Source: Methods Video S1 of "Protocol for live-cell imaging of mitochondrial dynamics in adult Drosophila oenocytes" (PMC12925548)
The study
The authors dissect the abdominal cuticle of adult female Drosophila with the oenocytes (hepatocyte-like cells) still attached, mount it under a coverslip in Schneider's medium, and film mitochondria by confocal microscopy, with or without the oxidative stressor paraquat.

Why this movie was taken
It is the untreated condition (no paraquat), for comparison with a paraquat movie. The flies carry PromE-GeneSwitch-GAL4 and UAS-mitoGFP, and RU486 feeding for 3 days switches on mitoGFP in oenocytes; green marks mitochondria. The protocol gives controls plain medium at the dish edge after 12 min of baseline; the video legend does not mention this addition. Single panel, 40× objective with zoom; the protocol uses one focal plane. Images every 2 min for 90 min (46 frames). Gaussian blur was applied for display. Scale bar 5 µm; no clock is printed.

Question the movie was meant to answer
What do the shape, number and position of mitochondria do over 90 min in untreated oenocytes, and does the preparation itself stay in place, in focus and equally bright?

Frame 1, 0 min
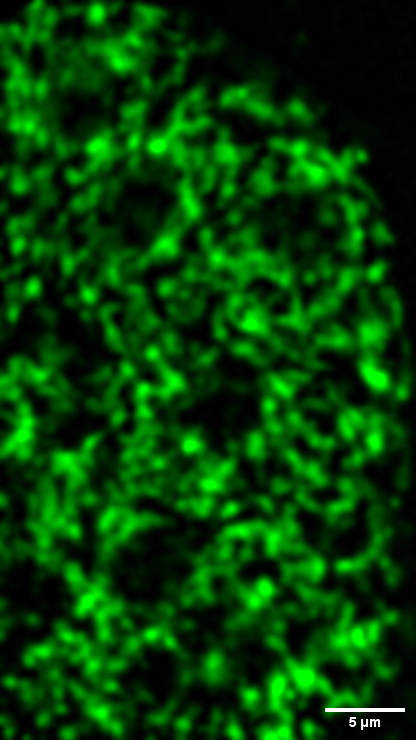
Oenocytes are hepatocyte-like cells under the fly's abdominal cuticle that make cuticular hydrocarbons and very-long-chain fatty acids and help handle lipid, work that leans on mitochondria for ATP and oxidative metabolism. In animal cells generally, mitochondria are remodelled by fusion (Marf and Opa1 in flies) and Drp1-driven fission, and are carried along the cytoskeleton; oxidative damage often tips this balance toward fragments. MitoGFP, switched on in oenocytes by RU486, reports where mitochondria are, not how well they respire. Without paraquat, this preparation tests whether the network holds its form over 90 min outside the fly, so that later changes under stress can be trusted.

At the start the oenocyte cytoplasm is densely packed with mitochondria, mostly short rods and grains with some longer, curved or apparently branched stretches, so the population is mixed rather than uniformly fragmented. They crowd up to a rounded margin, probably the edge of the oenocyte tissue, and leave gaps a few micrometres wide that are probably nuclei, lipid droplets or vacuoles; without a second marker, neither these nor the cell borders can be assigned. The brightest clumps are probably overlapping mitochondria, and blurring may merge neighbours, so apparent branches need not be fused. One frame cannot show fusion, fission or transport.

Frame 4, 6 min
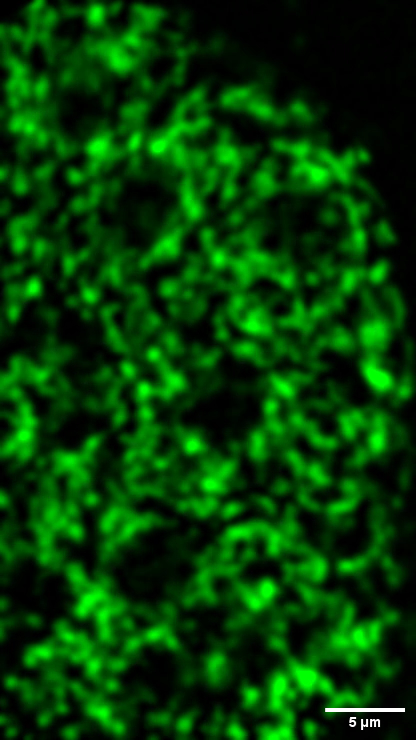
The oenocyte mitochondria largely hold their arrangement over these six minutes. The same rods, curved stretches and bright clumps can be followed from frame to frame, with a shared shift of under 0.1 µm, and no long-range transport or general fragmentation is visible. In such crowded cytoplasm, neighbours, cytoskeleton and contacts with ER or lipid droplets probably confine each mitochondrion to local jostling.

The larger mitochondria-free gaps also persist, which fits lasting occupants such as nuclei, lipid droplets or vacuoles better than momentary spaces, though it does not tell these apart. The changes are local. A short mitochondrion above an arched cluster in the lower part of the tissue dims by roughly a tenth to a fifth, and a short rod inside the rounded margin becomes more compact by 4 min. Each may have tilted or slipped slightly out of the plane, so neither is evidence of fission. Sampling every 2 min could also miss brief contacts or balanced fusion and fission.

Overall mitoGFP brightness falls by only 2–3% and the margin stays nearly constant, so the preparation starts out stable.

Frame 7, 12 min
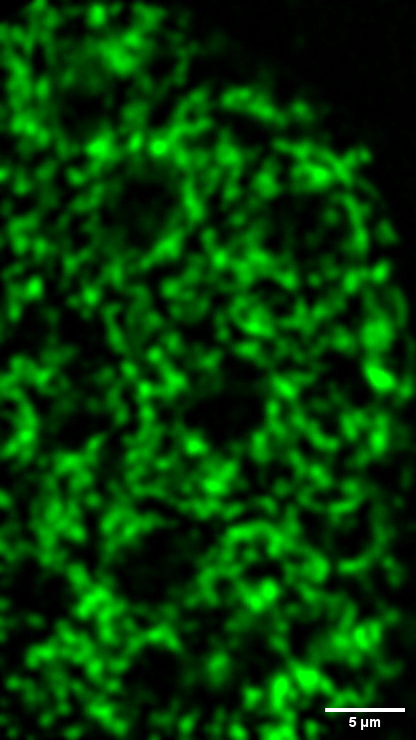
The oenocyte mitochondria remain essentially settled through the end of the 12-min baseline. The same clumps, rods and curved stretches keep their neighbours, the larger mitochondria-free gaps stay open, and no mitochondrion visibly travels through the crowd or breaks up.

The clearest difference is just inside the rounded margin, where a row of mitochondria beside one gap reads as a more continuous curved strand by 8 min and remains so. These mitochondria may have aligned end to end or moved more fully into the focal plane. Fusion is possible, but blurred outlines cannot show that membranes joined or contents mixed.

MitoGFP stays similarly bright and the margin holds its place, so there is no sign of swelling, collapse or general fragmentation from dissection or illumination so far. This gives a steady reference for the period when the protocol adds plain medium, although the frames do not show whether or when that was done here.

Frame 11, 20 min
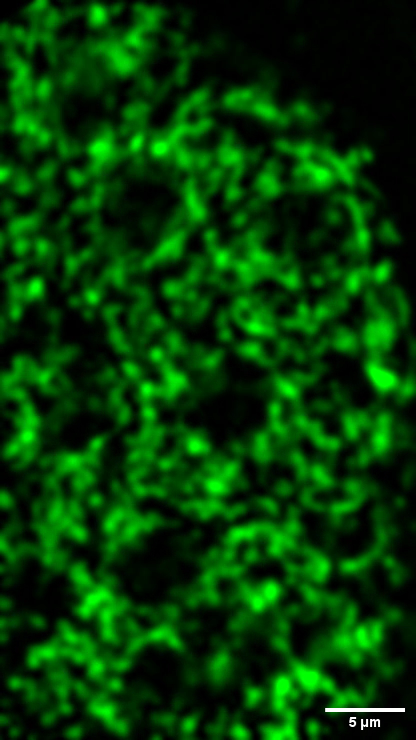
The oenocyte mitochondria keep their arrangement through the minutes just after the protocol's medium-addition step, with no burst of fragmentation, swelling or directed transport. The tissue itself moves, however: between 12 and 14 min the whole field slips sideways by about 0.1 µm, the largest step so far, then settles. Rods, clumps and gaps share this shift, so it is movement of the tissue or stage rather than motors carrying individual mitochondria. Its timing fits a small nudge from adding medium at the dish edge, although the frames do not record the addition. The mitochondria keep their shapes across the step, so any disturbance was mechanical and brief.

The curved strand inside the rounded margin also persists, so its alignment was not a momentary overlap, though fusion remains unproven. The short mitochondrion above the arched cluster keeps dimming, probably by leaving the plane. Deeper in the cytoplasm, a small ring-shaped mitochondrial profile keeps its dark centre. It may be a mitochondrion curled around a lipid droplet or vesicle, or several lying close together; its persistence argues against a chance crossing of moving mitochondria.

MitoGFP brightness is within 5% of the start, giving no sign of marked bleaching by 20 min.

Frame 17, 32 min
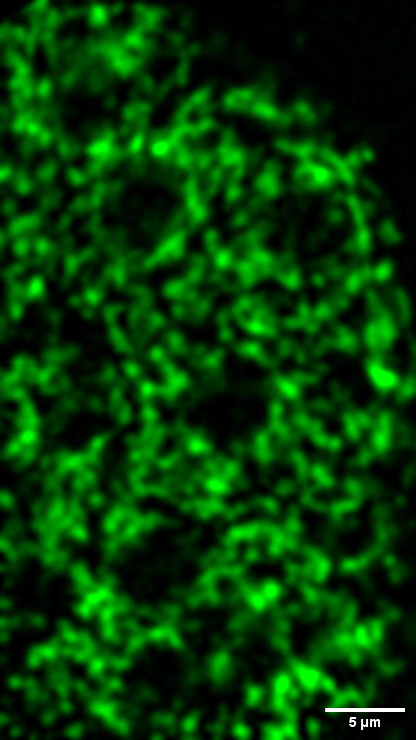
The oenocyte mitochondria still keep their overall arrangement. Most rods, clumps and gaps can be matched from 20 to 32 min, with no wave of fragmentation, swelling or long-range transport. The sideways slip has levelled off at about 0.3 µm from the starting position, so the tissue has settled and any active carriage of single mitochondria would be easier to see; none appears.

The ring-shaped profile deeper in the cytoplasm keeps its dark centre, which stays at roughly half the brightness of the surrounding rim throughout. Small frame-to-frame flicker does not add up to closure, so the mitochondrion is neither tightening nor being covered by a neighbour. The curved strand around a gap in the lower part of the tissue, near the margin, also holds its brightness. The short mitochondrion above the arched cluster remains faint, while its neighbours stay bright. That pattern fits one mitochondrion tilting or slipping out of the plane better than a general loss of signal, and it shows neither fission nor fusion.

MitoGFP brightness and the margin remain steady, so the preparation shows no broad bleaching or collapse.

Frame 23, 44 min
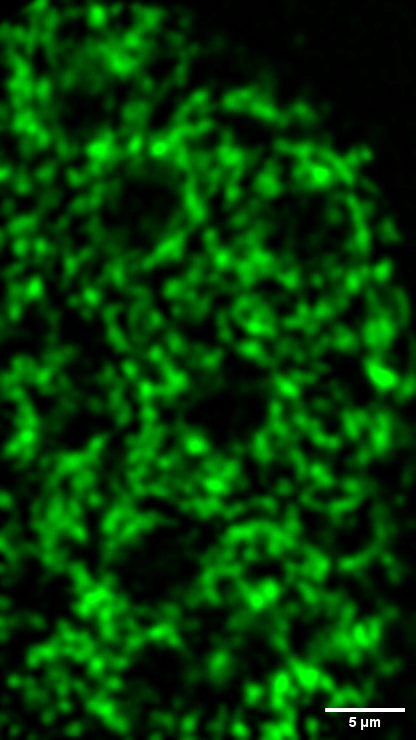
The oenocyte mitochondria show no clear net remodelling from 32 to 44 min. Around a mitochondria-free gap about 4 µm wide, the same three bright bodies line one side and the same tapered profiles border the other. None visibly divides, merges or leaves its place. Fission and fusion may be balanced or too small to resolve here, but they do not alter the network's overall form.

The ring-shaped profile deeper in the cytoplasm keeps the same dark centre, and the curved strand around the lower gap near the margin keeps the same brightness. A curled mitochondrion free to move would probably open, close or tilt over twelve minutes, so something probably holds this shape: a droplet or vesicle inside it, tethering to ER, or pressure from neighbours.

MitoGFP brightness changes by only about 1% and the margin holds, so about halfway through the recording the untreated tissue shows no obvious fragmentation, swelling or marked bleaching. This does not test membrane potential or respiration.

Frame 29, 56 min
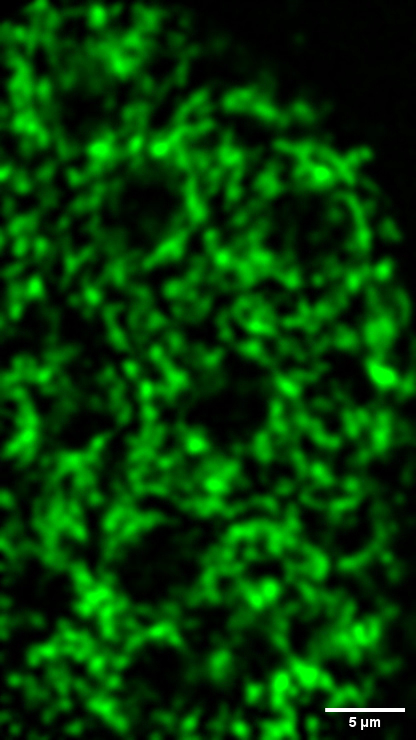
The oenocyte mitochondria again show no clear net change from 44 to 56 min. Around the central mitochondria-free gap, the bright compact bodies, the forked profile and the short rods keep their shapes and neighbours, and none visibly divides, joins another or travels away. The curved strand inside the rounded margin also persists, and the ring-shaped profile keeps its dark centre.

Nearly an hour into the recording, there is neither general fragmentation nor obvious elongation into a more connected network. Crowding and tethering probably keep the mitochondria in place, but stillness alone does not prove health: low ATP or limited oxygen under the coverslip could also reduce motility, and mitoGFP cannot distinguish these. Still, the mitochondria were already this settled at the start, so nothing here suggests a progressive loss of movement. Brightness and margin remain steady.

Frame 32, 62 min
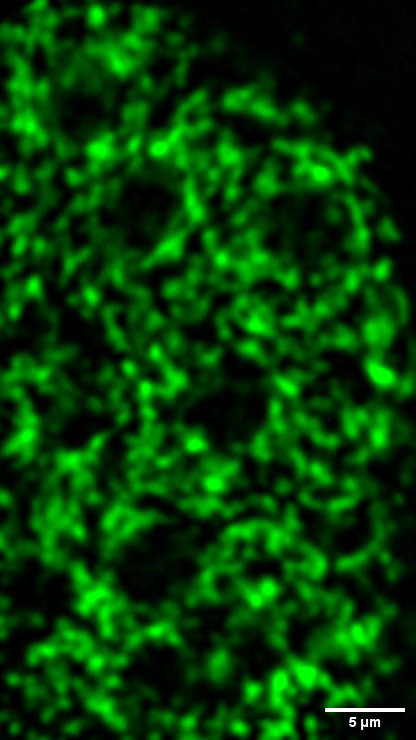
The oenocyte mitochondria show no clear change from 56 to 62 min. The curved strand inside the rounded margin, the small grain beside it and the clumps below the neighbouring gap all keep their shapes and neighbours. The tissue drifts by less than 0.1 µm as a whole, and slight brightness differences are close to frame-to-frame flicker. The ring-shaped profile keeps its small dark centre.

This persistence refines the earlier idea of balanced fission and fusion. Frequent, balanced events would preserve the overall population while reshuffling individual shapes, yet the same recognisable mitochondria remain in place. Resolvable remodelling is therefore probably rare in this plane, although brief contacts between frames, or exchanges hidden within blurred clumps, could be missed. With the margin and mitoGFP brightness still steady just past an hour, the untreated preparation remains a sound structural baseline, though not a measure of respiration.

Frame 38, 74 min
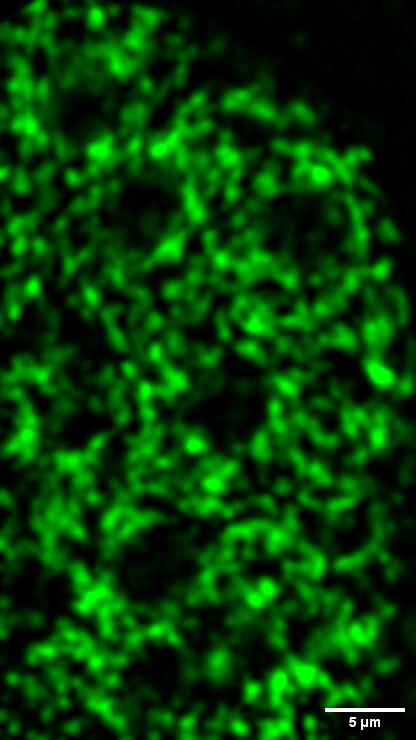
Most oenocyte mitochondria keep their shapes and places from 62 to 74 min, but one local change begins near the outer edge. There, a bright mitochondrial body strengthens its link toward the neighbour above it: the mitoGFP signal between them rises by about 40% between 68 and 72 min and stays high. The body may be extending or fusing with its neighbour, or an arm may be tilting into the plane; blurred outlines cannot separate these. A thin branched mitochondrial thread beside it is unchanged, as are the curved strand inside the rounded margin and the clumps bordering its gap.

The ring-shaped profile keeps its dark centre. Rings deserve attention because, in other cells, oxidative stress or loss of membrane potential can turn mitochondria into rounded, ring-like forms, within 10 min in cultured cells given an uncoupler (PMC5762872). Here such shapes do not visibly spread to neighbouring mitochondria, so this profile is more likely a local arrangement, perhaps around a droplet or vesicle, than the start of a general stress response.

MitoGFP brightness and the margin remain steady. Any light-induced damage from repeated imaging has therefore not become visible as fragmentation or swelling, although subtler loss of function would escape this reporter.

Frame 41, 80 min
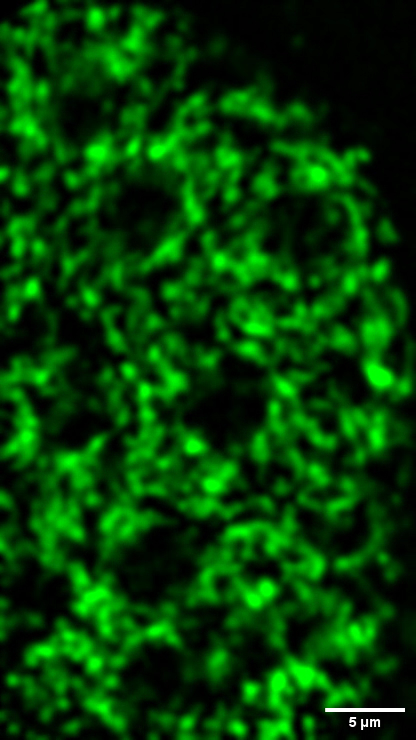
The oenocyte mitochondria keep their overall layout from 74 to 80 min, but several profiles change together between 76 and 80 min. A bright clump inside the rounded margin rounds up, and the mitoGFP bridge joining it to a neighbouring rod dims by about a quarter. The edge body separates more clearly from part of the mass above it while keeping its new upward arm, and the curved strand around the lower gap also dims. Separate mitochondria would be unlikely to remodel in the same few minutes by chance, so a slight depth step of the tissue probably explains most of this. The clump's rounding could still include a real pinching of its bridge, which one plane cannot show.

The curved strand inside the rounded margin stays continuous beside its gap, and the ring-shaped profile keeps its dark centre. The mitochondria-free gaps also keep their size and outline, without visibly swelling, merging or being invaded. Whatever fills them, the cells show no obvious vacuolation, and any large lipid droplets among them are not visibly growing or being used up. Lasting occupants of this kind probably help fix the layout by confining mitochondria to the cytoplasm between them.

Overall mitoGFP brightness and the margin hold, so the untreated structural baseline now extends to 80 min.

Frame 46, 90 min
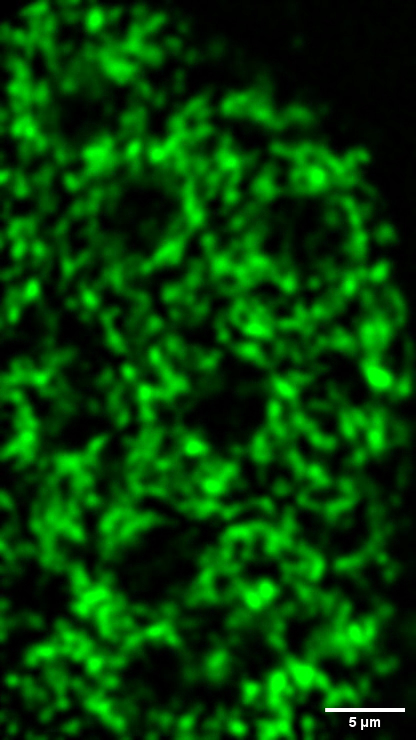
Most oenocyte mitochondria end the 90 min where they were at 80 min, but those near the outer edge visibly rearrange. A thin, branched mitochondrial thread there is continuous through 82 min. By 84 min its main limb has parted, with the signal in the gap down to less than half, and by 86–90 min beads remain along its former path. In the same two minutes, the bright body beside it pushes out a blunt lobe of about 0.6 µm toward the thread, and the lobe persists. Fission or breakage with one stretch retracting into the body would explain both changes. A local tilt out of the plane could mimic the break, but the rest of the field hardly changes, so a general loss of focus cannot explain it. MitoGFP does not report Drp1 or tension, so the cause is unknown. One such event in a single plane is not general fragmentation; it may be ordinary turnover or an early effect of long imaging.

The curved strand inside the rounded margin looks somewhat more beaded at 90 min, about as uneven as at the start, so slight depth movement is as plausible as thinning before fission.

The gaps, margin and mitoGFP brightness hold. The untreated tissue therefore shows no widespread fragmentation, although mitochondrial function remains unmeasured.

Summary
Oenocytes, the fly's hepatocyte-like cells, make cuticular hydrocarbons and handle lipid, work that depends on mitochondria. In animal cells, fusion, Drp1-driven fission and cytoskeletal transport can reshape these organelles. MitoGFP reports their position and form, not respiration.

Here the mitochondria form a dense, mixed population of rods, grains and curved stretches around persistent gaps, and nearly all keep that arrangement from 0 to 90 min. Early changes are small: a strand inside the rounded margin becomes somewhat more continuous by 8 min, and one short mitochondrion dims over the first half hour. Between 12 and 14 min, when the protocol adds medium, the whole tissue slips by about 0.1 µm without changing mitochondrial form. A ring-shaped profile keeps its dark centre throughout. The clearest remodelling comes late and near the outer edge: a bright body strengthens its link to a neighbour at 70–72 min, and between 82 and 84 min a thin branched thread parts while the body pushes out a lobe. Crowding and tethering probably confine the other mitochondria, although low ATP or limited oxygen could also contribute.

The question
The movie answers this partly. Shape and position hold for nearly all mitochondria, with no general fragmentation, swelling or long-range transport; the edge thread is the main exception. Number shows no obvious change, but crowded, blurred profiles cannot be counted reliably, and rare or brief fission and fusion could be missed.

The preparation stays within about 0.3 µm of its starting position, mostly by shared movement that later partly reverses. Sharpness is steady overall, with a probable slight depth step at 76–80 min. Average mitoGFP brightness stays within about 5% of its starting value, dipping until about 26 min and ending slightly higher, so there is no net bleaching. One field and plane cannot establish variation between flies or mitochondrial function.

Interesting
1. The mitochondria are strikingly still. In the paraquat movie, even the first 12 min, presumably before the drug, show more mitochondrial rearrangement and about 0.8 µm of drift, against 0.2 µm here, also after both are blurred alike. This stillness may therefore belong to this cell or mount (crowding, tethering or energy limitation) rather than to untreated oenocytes in general. I am confident of the difference, not its cause. The same cell before and after drug, several flies, and a membrane-potential dye with and without added oxygen would test it.

2. The edge thread parts as the neighbouring body extends a lobe. This fits fission or retraction, and its confinement argues against general defocus, but local tilt remains possible; confidence in real remodelling is moderate. Rapid z-stacks, photoactivated mitoGFP and Drp1 knockdown would test it.

3. The ring-shaped profile and larger gaps persist. The ring may encircle a droplet or vesicle, and some gaps may be nuclei or lipid stores. Their persistence is fairly certain; their contents are unknown. Neutral-lipid, nuclear and membrane markers, with z-stacks or electron microscopy, would identify them and distinguish a true ring from neighbouring mitochondria.

